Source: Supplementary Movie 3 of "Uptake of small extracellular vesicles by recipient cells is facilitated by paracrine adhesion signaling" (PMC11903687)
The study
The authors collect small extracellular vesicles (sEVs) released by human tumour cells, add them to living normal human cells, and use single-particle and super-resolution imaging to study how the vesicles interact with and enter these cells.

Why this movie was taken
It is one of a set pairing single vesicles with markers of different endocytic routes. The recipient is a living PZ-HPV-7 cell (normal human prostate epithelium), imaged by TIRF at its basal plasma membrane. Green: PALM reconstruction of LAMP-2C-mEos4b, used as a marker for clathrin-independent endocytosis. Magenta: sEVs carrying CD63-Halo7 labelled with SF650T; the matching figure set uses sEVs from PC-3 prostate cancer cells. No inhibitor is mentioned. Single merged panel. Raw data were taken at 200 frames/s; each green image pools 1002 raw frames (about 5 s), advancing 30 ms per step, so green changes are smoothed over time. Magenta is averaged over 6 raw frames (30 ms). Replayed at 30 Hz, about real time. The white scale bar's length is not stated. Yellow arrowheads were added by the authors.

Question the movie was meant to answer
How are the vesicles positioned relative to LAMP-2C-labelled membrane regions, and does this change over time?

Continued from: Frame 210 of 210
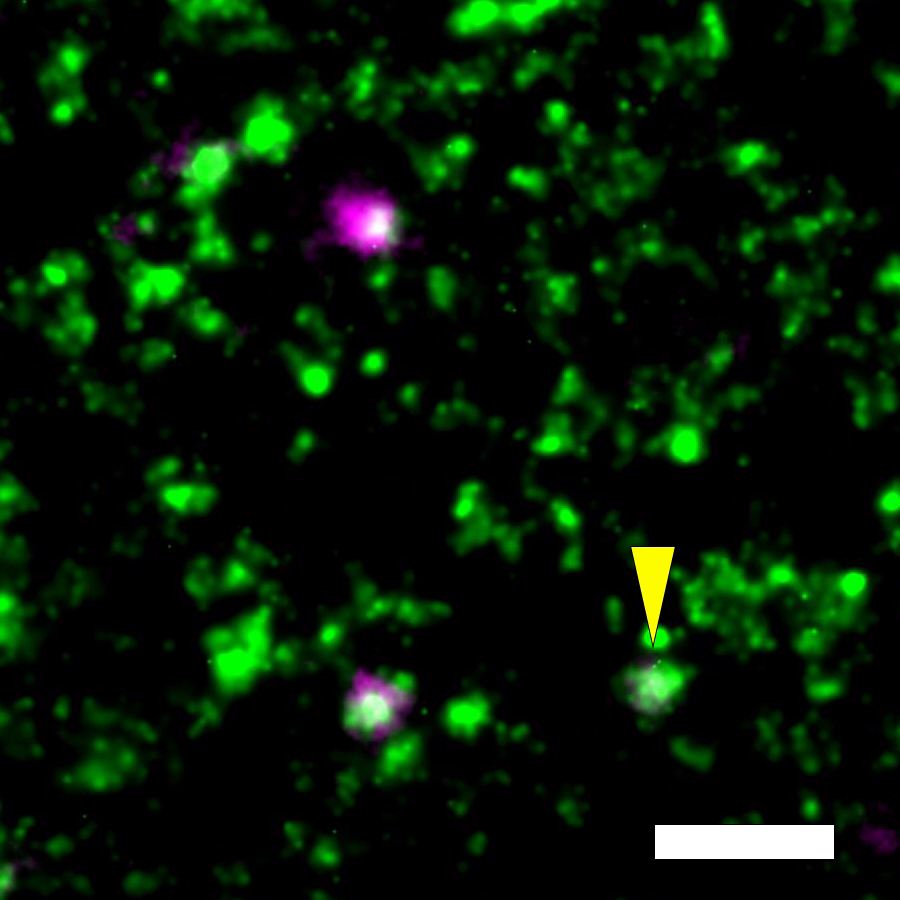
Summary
Prostate epithelial cells can hold tumour-derived vesicles at their surface before any uptake. On living fibroblasts, CD63 vesicles from PC-3 cells bind mainly to laminin, through integrins carried by the vesicle (PMC12042775); whether that grip acts here is not tested. The three marked vesicles stayed at the basal membrane throughout the 4.5 s recorded (frames 61 to 210). Their centres scattered by only about 25 to 35 nm along each axis, near what image noise alone could give, and did not spread further over 3 s, which suggests tethering. Their CD63 dimmed to different extents, by about a quarter in the upper vesicle, half in the lower-left and four fifths in the lower-right, but none visibly entered or left. Weaker CD63 signals came and went, probably from loosely held or dim vesicles.

The cell meanwhile reorganized its LAMP-2C. It fell to typical membrane levels under the upper vesicle by about 2 s, then a new cluster formed against that vesicle's side between about 2.3 and 2.9 s. LAMP-2C nearly doubled under the lower-right vesicle by about 2.2 s, and the lower-left cluster persisted. Clusters also formed and faded without CD63. Neighbouring images share most of their 5 s of detections, so losses are poorly timed, but the first and last share only about 0.5 s, so differences between them rest mainly on new detections.

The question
The marked vesicles stay on or beside LAMP-2C-labelled membrane for most of the movie, but the arrangement differs among them and does change. The lower-left vesicle stays over a dense cluster (frames 61 to 210). The upper one starts beside a bright spot on an elongated patch (61), has almost no LAMP-2C beneath it around frame 127, and regains it off-centre, roughly 150 nm from its middle (156 to 210). The lower-right one begins over weak LAMP-2C and ends over a stronger patch (61, 137, 210). Fainter vesicles overlap LAMP-2C inconsistently.

The movie answers this partly. The two lower vesicles sit in the most LAMP-2C-rich few per cent of this membrane throughout, but the authors chose these vesicles as colocalization events, so that is not an unbiased test. Three vesicles, abundant LAMP-2C and pooling leave chance overlap possible, and entry is not shown.

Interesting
LAMP-2C increases under the lower-right vesicle before most of its CD63 is lost: the gain is complete by about frame 133, and a sharp, lasting CD63 drop follows at about frame 186. The cell could be recruiting LAMP-2C around a docked vesicle that then starts to move inward. Bleaching is at least as plausible: two vesicles in the matching caveolin-1 movie lost about 40 to 50% of their CD63 over the same time, and a vesicle with few dyes could lose more. Confidence is low. Many docking events aligned in time, with a pH-sensitive vesicle label and molecule counting, would test it.

The upper vesicle stays docked while the LAMP-2C beneath it is lost and then rebuilt, so its tether may not depend on a lasting LAMP-2C patch. Confidence is moderate, because pooling means the loss may have begun before the movie. LAMP-2C knockdown and integrin- or laminin-blocking antibodies, scored by vesicle dwell time, would test this.

LAMP-2C condenses into compact spots without visible CD63, for example left of the upper vesicle over about 0.5 s (frames 160 to 175), and a cluster between the lower vesicles is lost by frame 99 with another forming near the same place by frame 175. These may be endocytic sites or arriving organelles. I am fairly confident of the change, not its cause. Surface-only LAMP-2C labelling alongside a lysosome marker, and inhibition of clathrin-independent uptake, could separate them.

